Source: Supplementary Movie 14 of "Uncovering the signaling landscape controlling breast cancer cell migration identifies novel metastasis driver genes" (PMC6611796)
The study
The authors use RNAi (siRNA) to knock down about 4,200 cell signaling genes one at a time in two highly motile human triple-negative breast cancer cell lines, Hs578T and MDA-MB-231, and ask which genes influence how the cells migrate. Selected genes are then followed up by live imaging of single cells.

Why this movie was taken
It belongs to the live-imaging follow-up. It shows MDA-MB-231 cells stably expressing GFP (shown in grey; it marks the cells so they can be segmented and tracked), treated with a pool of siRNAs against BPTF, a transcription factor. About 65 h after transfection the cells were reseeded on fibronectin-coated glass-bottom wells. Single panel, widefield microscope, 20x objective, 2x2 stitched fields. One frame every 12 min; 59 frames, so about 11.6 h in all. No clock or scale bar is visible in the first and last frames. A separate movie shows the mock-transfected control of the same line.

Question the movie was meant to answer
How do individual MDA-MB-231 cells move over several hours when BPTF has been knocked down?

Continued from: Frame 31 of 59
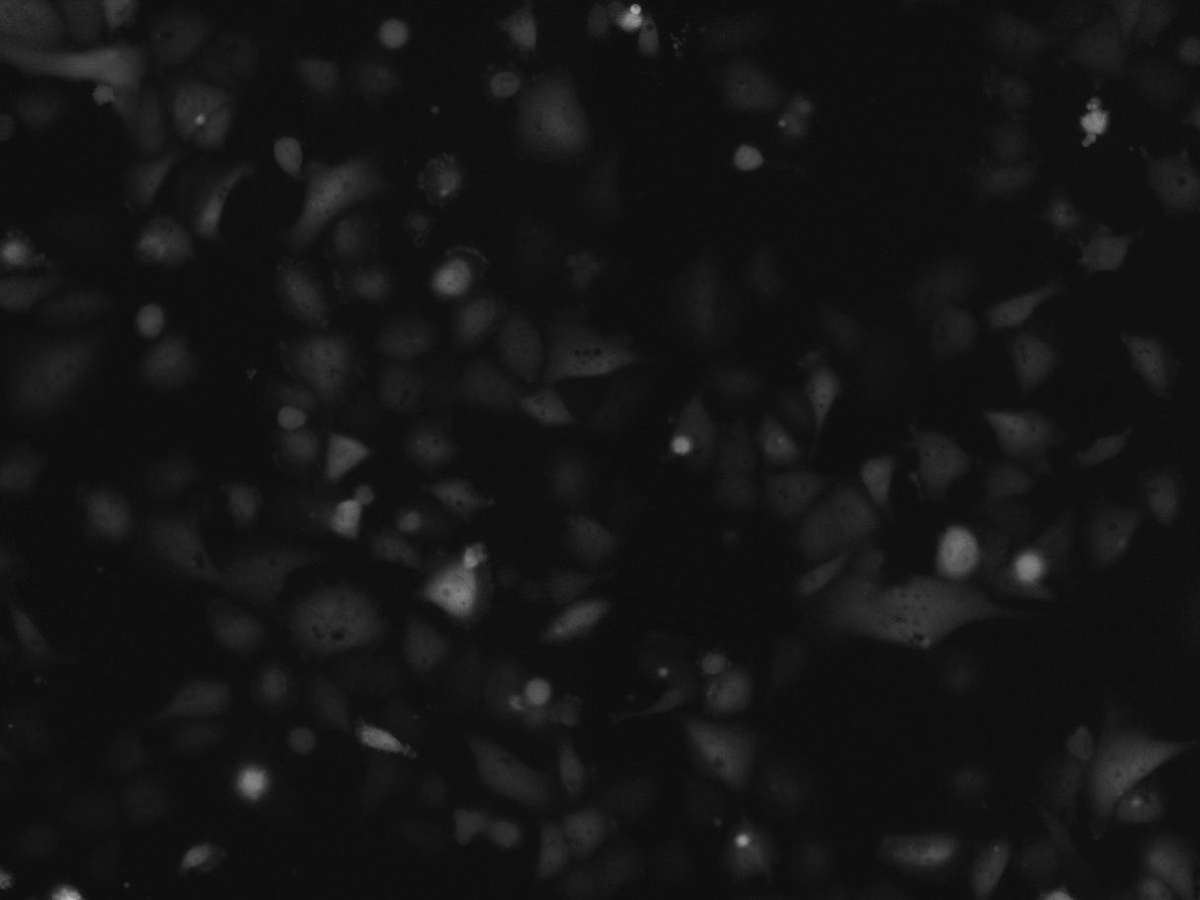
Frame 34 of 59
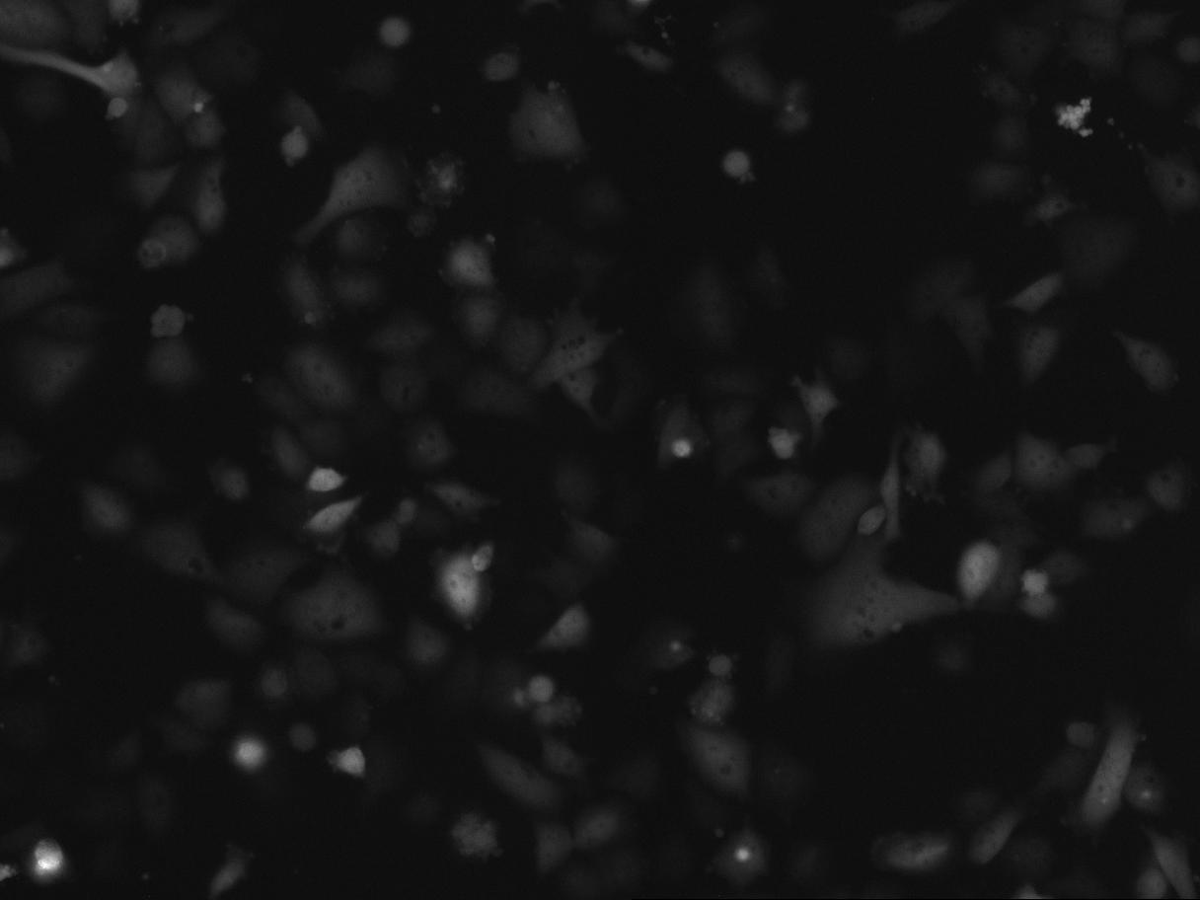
These knockdown cells are still dividing and crawling. The former teardrop beside the giant cell becomes two bodies at frame 33, and the lower one is dimmer and flatter by frame 34, so its nearly two hours of rounding now look mitotic. By contrast, the two waisted lobes near the bottom edge merge by frame 33 into one lumpy body, so furrow regression or overlapping, blebbing daughters must be considered. A left-side body, one of those blebbed since the start, also becomes two-lobed at frame 32, then lumpy again, which favours blebbing over division.

Adhesion and contraction also change quickly. The bright spindle near the lower left collapses into a compact body within one interval, while the broad lower-right cell narrows into a spindle between frames 33 and 34, probably as adhesions release under myosin tension. Conversely, the long-rounded upper-right cell, still single, becomes broad and dim by frame 32, as expected when it spreads thin.

The giant cell shortens its pointed end beside the bright neighbour while its opposite side broadens and its vacuoles shift that way. The compact triangle above it stretches again. The upper-right fragments stay clustered without respreading, strengthening the case for apoptosis.

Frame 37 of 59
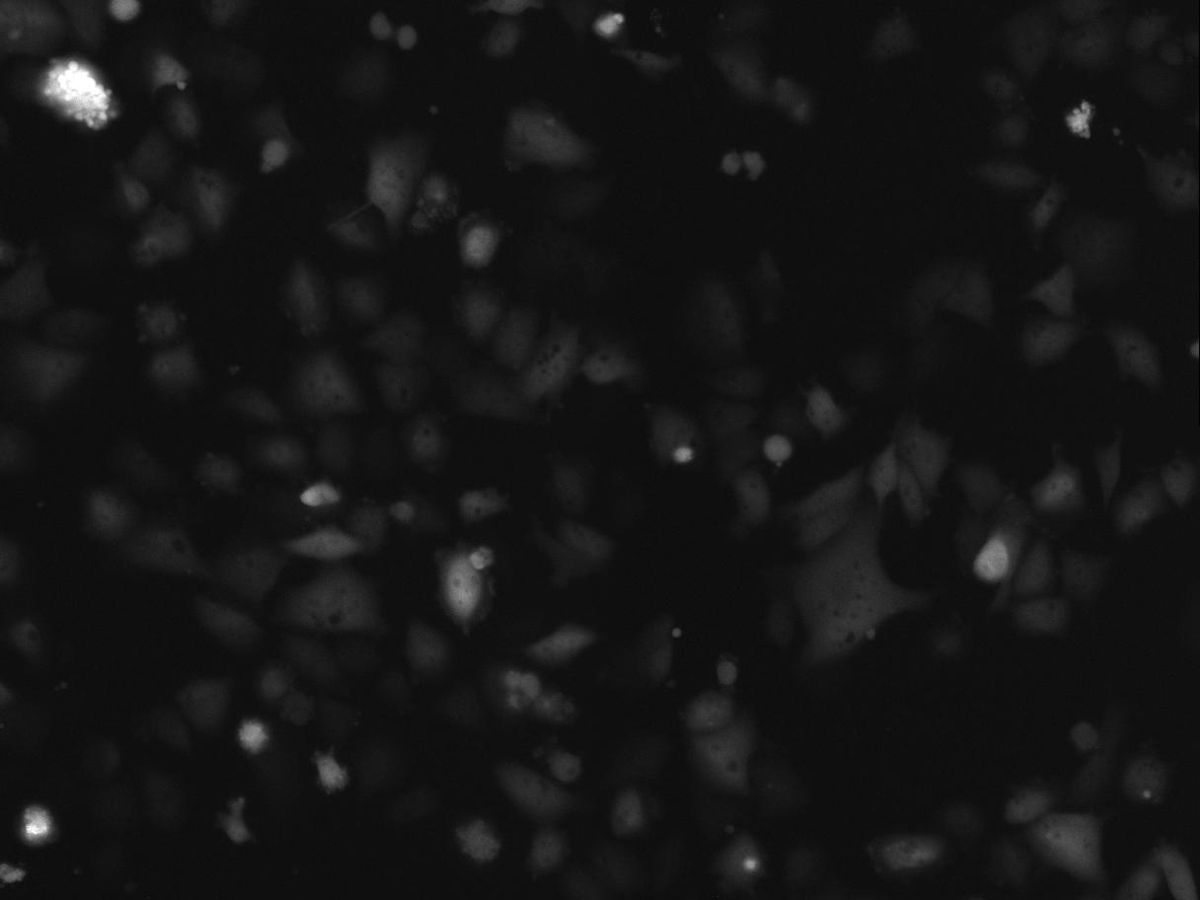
The knockdown cells pass through several mitoses at once. Near the upper edge, two isolated spheres each become two small, equal ones between frames 36 and 37, and a lower-central sphere elongates, then splits by frame 36 and blebs, as daughters often do. Beside the bright neighbour, both bodies from the former teardrop flatten into dim, spread cells by frame 36, confirming that division.

A tailed cell in the upper left-centre shows rear release. Its tail thins by frame 36, then mostly retracts within one interval, leaving a fine thread, probably as adhesions yield to myosin tension. The giant cell likewise draws its pointed end off the bright neighbour. The collapsed lower-left spindle respreads along a new axis, and the narrowed lower-right cell broadens, so both contractions were reversible.

At the upper-left edge, the long-armed cell vanishes between frames 36 and 37 as a very bright, densely blebbed mass appears. The mass holds at least three times the GFP of the arm seen in the field, so collapse of the visible part alone cannot explain it. Either a larger body recoiled in from beyond the field edge or a dying clump drifted in.

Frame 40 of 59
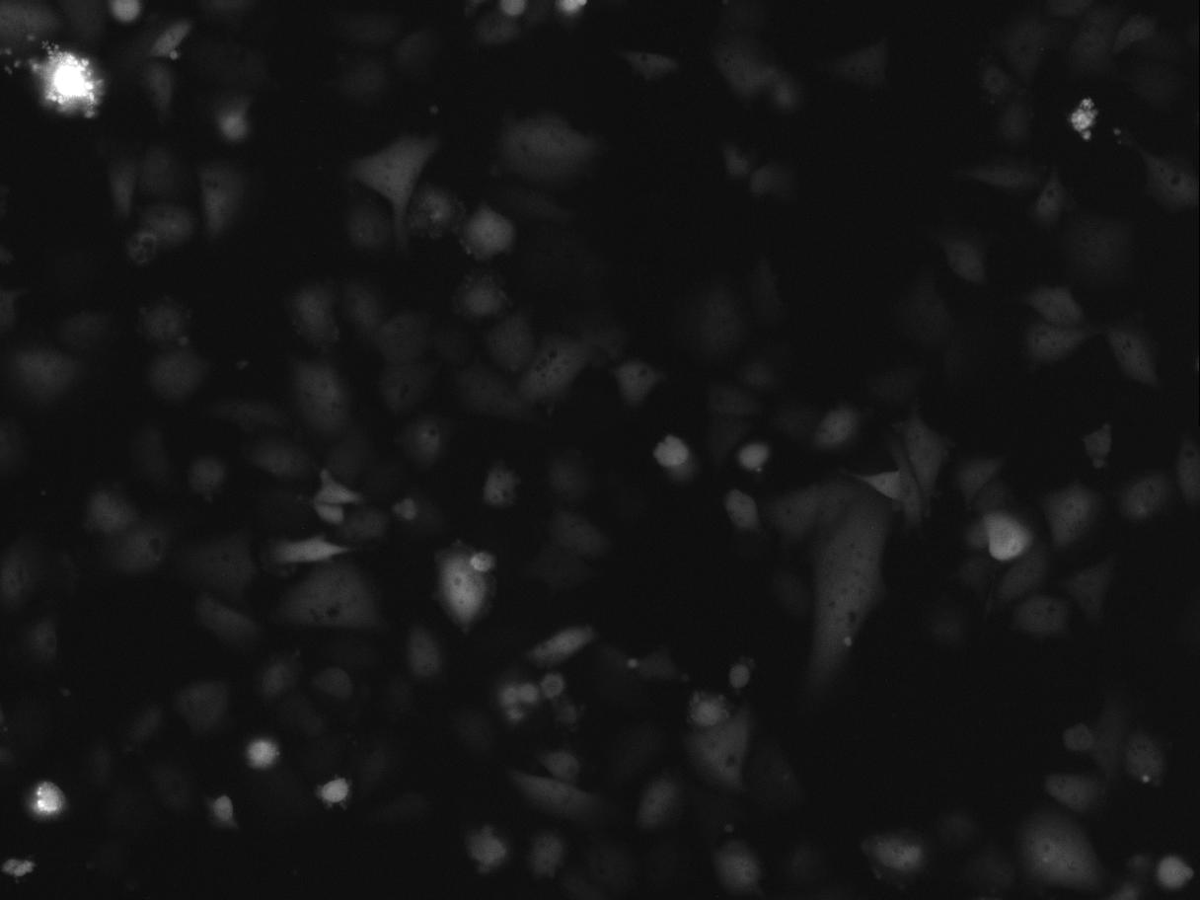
The giant knockdown cell now rebuilds its polarity along one axis. Its pointed side arm persists through frame 38, then is gone by frame 39 as the cell narrows and extends its lower end into open substrate. Probably the arm's adhesions failed under myosin tension while actin-driven protrusion continued elsewhere. The tailed cell in the upper left-centre loses its fine thread and spreads a wide fan opposite a tapered tail, so front and rear remain distinct.

Both pairs of spheres near the upper edge flatten into dim, spread cells by frame 40, strongly supporting completed mitoses with daughters re-adhering within about 36 minutes. The lower-central bodies stay rounded, so their outcome is less certain. A lower-right spindle becomes spherical within one interval, while a dim central cell rounds more gradually; both could be entering mitosis or losing adhesion.

The blebbed upper-left mass compacts, then is ringed by small fragments by frame 40, strengthening the case for apoptosis. In the upper right, a spread neighbour pushes a process toward the apoptotic cluster and reaches its nearest fragments by frame 40, possibly the start of debris contact or uptake.

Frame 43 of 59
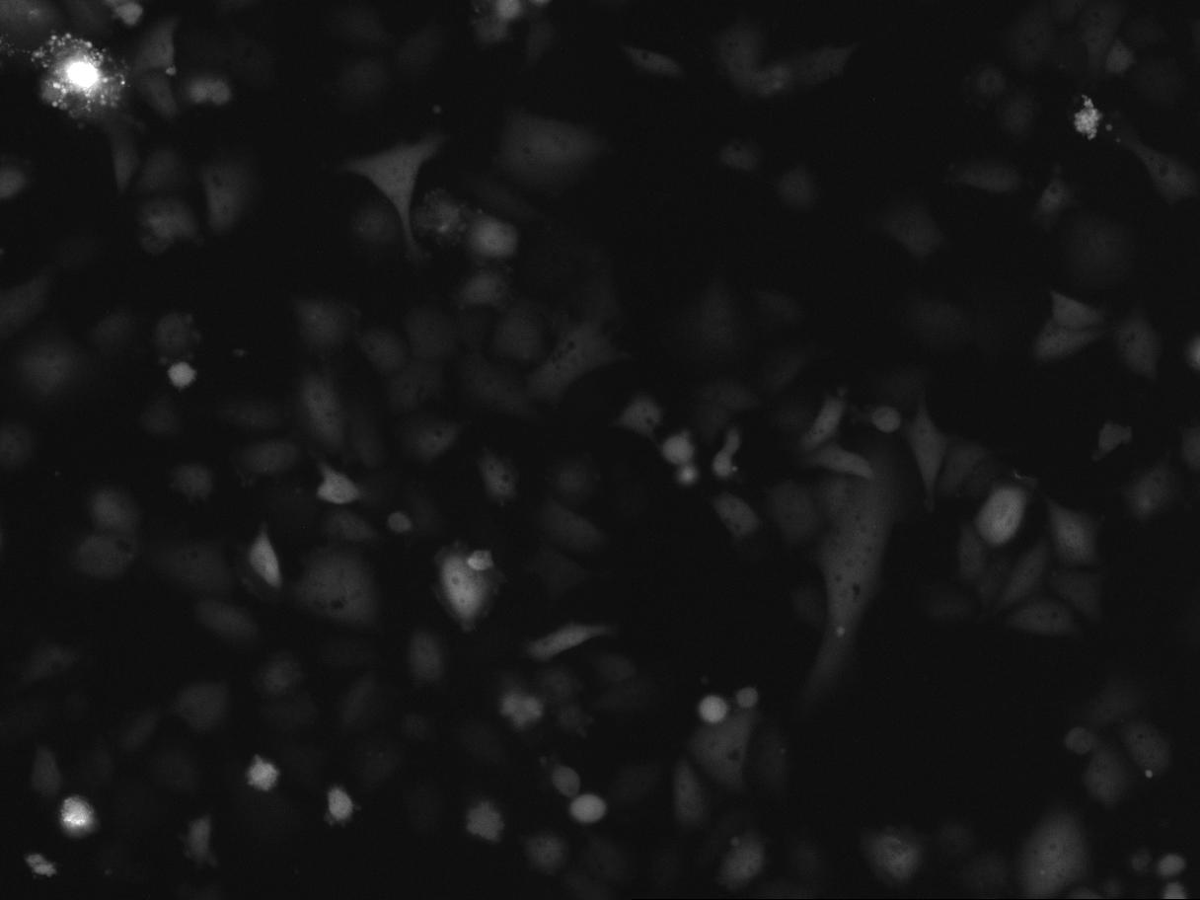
The knockdown cells keep rebuilding their polarity quickly. The lower-left spindle pulls into a compact body by frame 41, then re-elongates by frame 42 almost at right angles to its old axis. Adhesions probably released under myosin tension and re-formed elsewhere on the fibronectin; 24 minutes is too brief for typical mitosis. Its former partner likewise contracts, then respreads into a triangle.

Two more divisions look likely. A rounded upper-left cell elongates, then becomes two-lobed by frame 42 and stays so, while a sphere in the lower-right corner is replaced by two smaller bodies by frame 43. A bottom-centre spindle rounds within one interval, either entering mitosis or losing grip.

The fan-shaped upper cell gains concave sides and a longer, thinner tail with little net advance, as expected when contraction pulls against corners that remain anchored. The giant cell also barely advances. Fragments spread farther around the bright upper-left mass, further supporting apoptotic breakup.

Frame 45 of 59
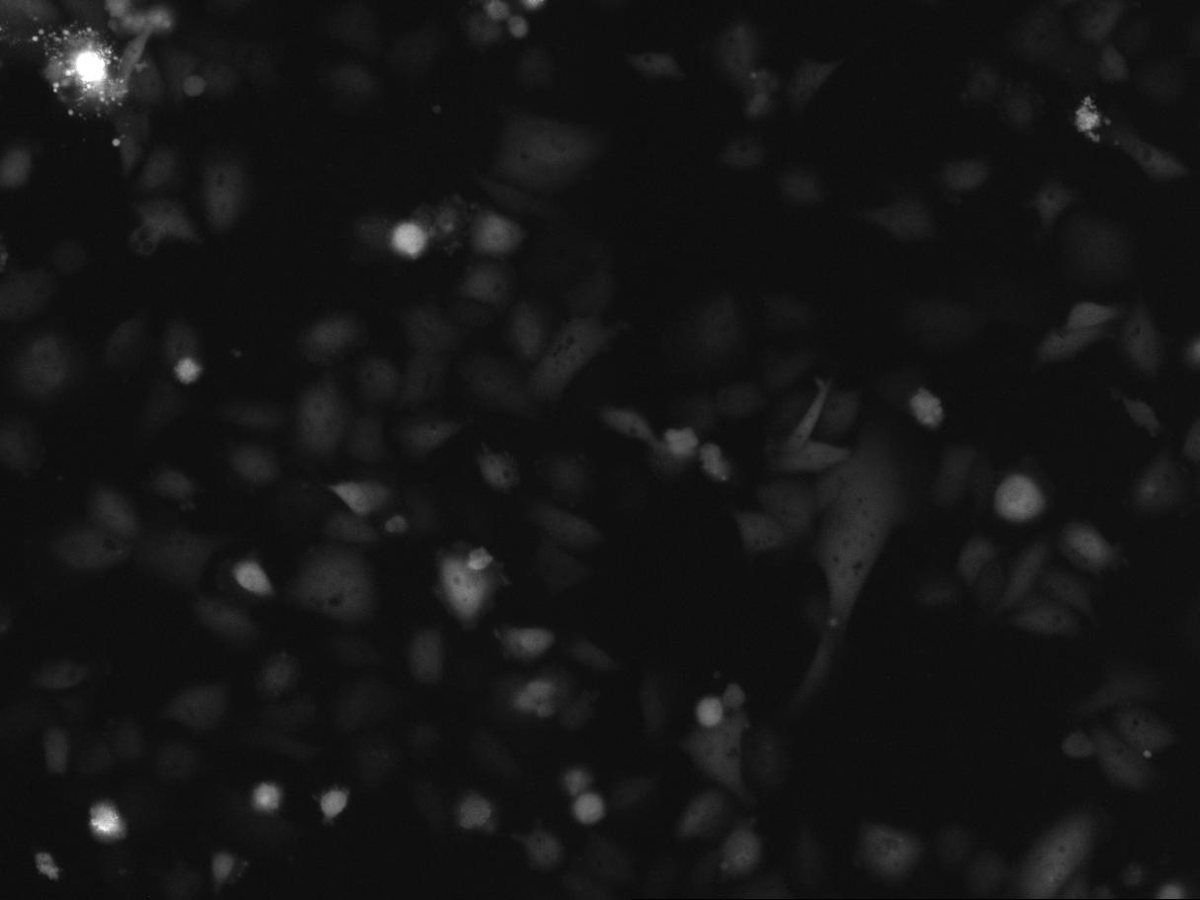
Contraction outpaces spreading in several knockdown cells. The fan-shaped upper cell keeps its concave sides and long tail through frame 44, then by frame 45 a bright sphere sits near the old tail tip. Its broad front probably let go first, so myosin tension recoiled the body toward the tail anchor. That could be mitotic entry or adhesion failure, and only a later division or respreading will tell.

A large bright cell beside the giant cell changes from oval to nearly spherical by frame 44 and stays round, favouring mitotic rounding. Nearby, a spindle shortens, then appears to become a compact, lumpy body, while a lower-central spindle contracts toward one end.

The giant cell's lower extension thins into a curved tail as its upper body broadens, so the lower end may now be trailing, weakening my reading of it as the leading edge. In the upper right, the neighbour elongates toward the apoptotic cluster until its process meets it by about frame 44, directed contact that would suit debris uptake. At the upper edge, an arched mass separates into distinct bodies, probably adherent neighbours or late-separating sisters.

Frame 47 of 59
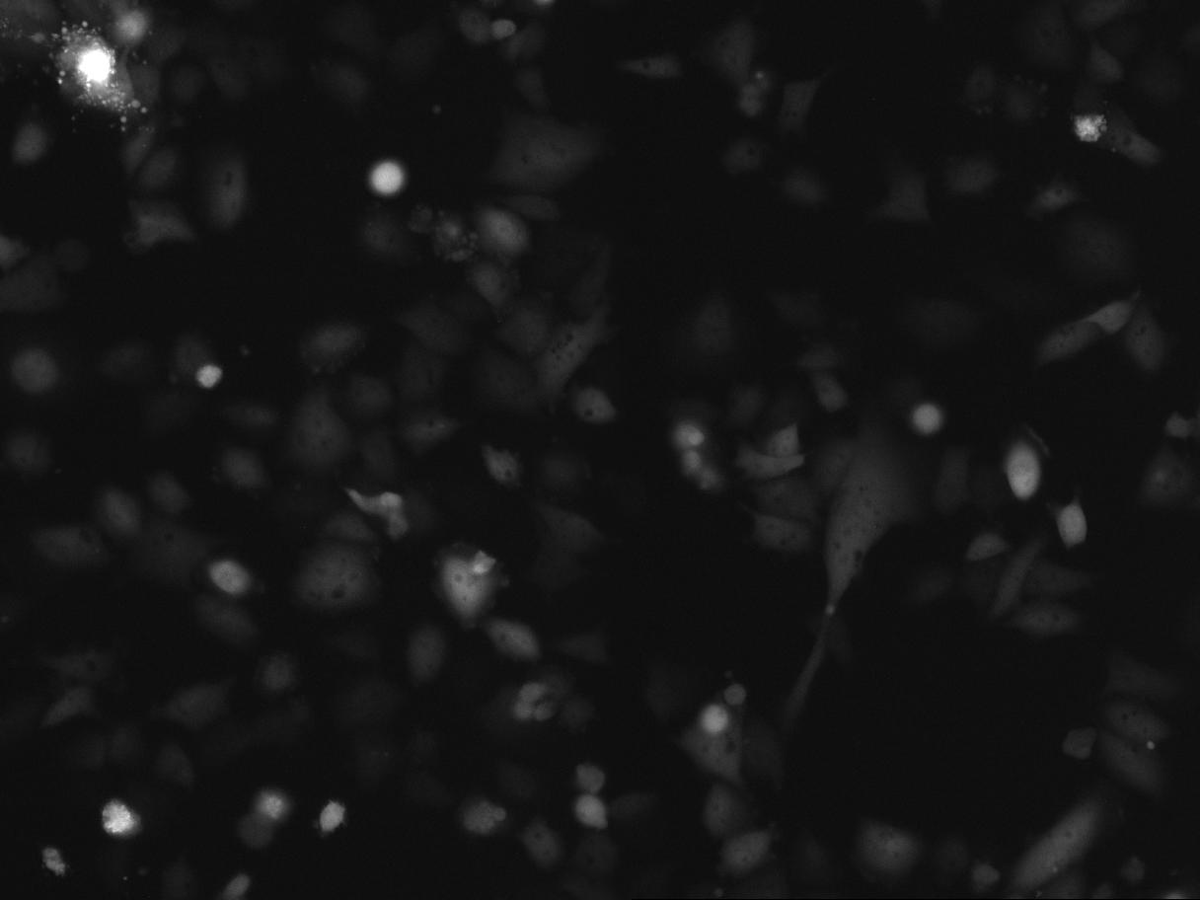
The knockdown cells are mostly switching grip rather than dividing over these 24 minutes. The large sphere beside the giant cell becomes angular by frame 46, then forms an elongated oval with a fine strand beside it by frame 47, without splitting. This corrects my mitotic reading; it probably loosened its adhesions, then regripped. By contrast, the lumpy body between it and the giant cell smooths into a sphere by frame 46 and stays round, as expected if mitotic cortical tension is rising.

The sphere near the fan-shaped cell's old tail moves nearly two diameters back toward where the fan's body had been, most of it by frame 46, and remains round. That slowing return fits elastic recoil along strands still anchored at the old front, or drift of a poorly held cell, so spread adhesion has largely failed, whether or not it is mitotic.

The giant cell's lower extension thins to a thread while its upper body stays broad, supporting a trailing tail still anchored at its tip. Left of it, the forked long spindle shortens into a triangle, probably by rear release under myosin tension. In the upper right, the neighbour's cell body has drawn up against the apoptotic cluster by frame 47.

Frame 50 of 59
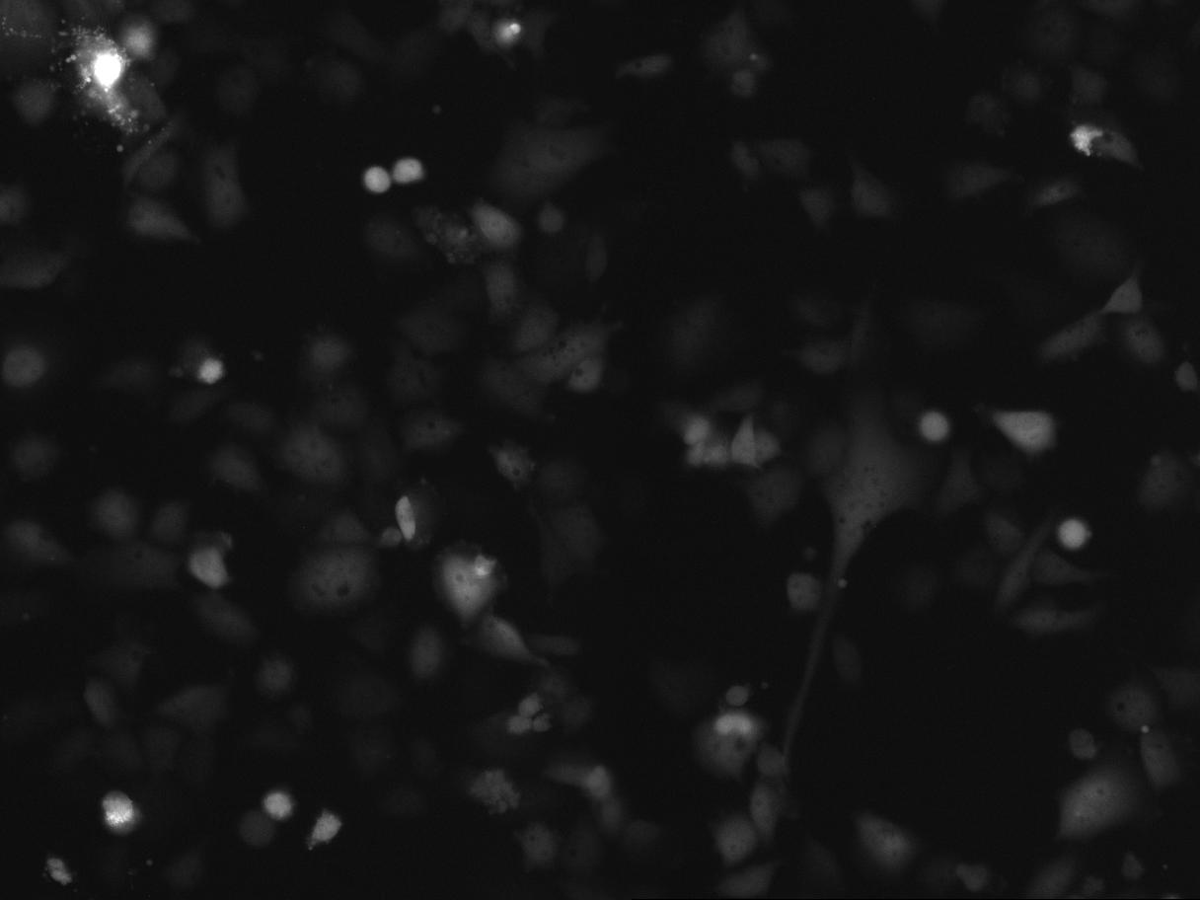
A knockdown cell now settles one of my open questions. The sphere that glided from the fan-shaped cell's old tail stays single through frame 49, then becomes two equal spheres by frame 50. Rounding for about an hour before a fast split favours mitotic entry, with weakened adhesion allowing the glide, over adhesion failure alone. Beside the giant cell, one sphere remains undivided, while a small angular cell farther out becomes a sphere by frame 48 and stays round, probably entering mitosis. The bright oval cell above it instead spreads into a pointed triangle, confirming that it regripped.

The giant cell's body and vacuoles shift upward, yet its lower extension reaches farther down and its neck thickens by frame 50. A passive tail anchored at its tip should not advance that way, so the cell is probably being stretched between two active ends, with adhesions and protrusion at both.

Near the bottom edge, the cell that rounded at frame 43 splits into two small spheres at frame 48, which begin to flatten by frame 50: another mitosis finished after about an hour. Beside it, the lumpy body that formed when two lobes merged becomes a dim, granular cluster, so a failed division there probably ended in death.

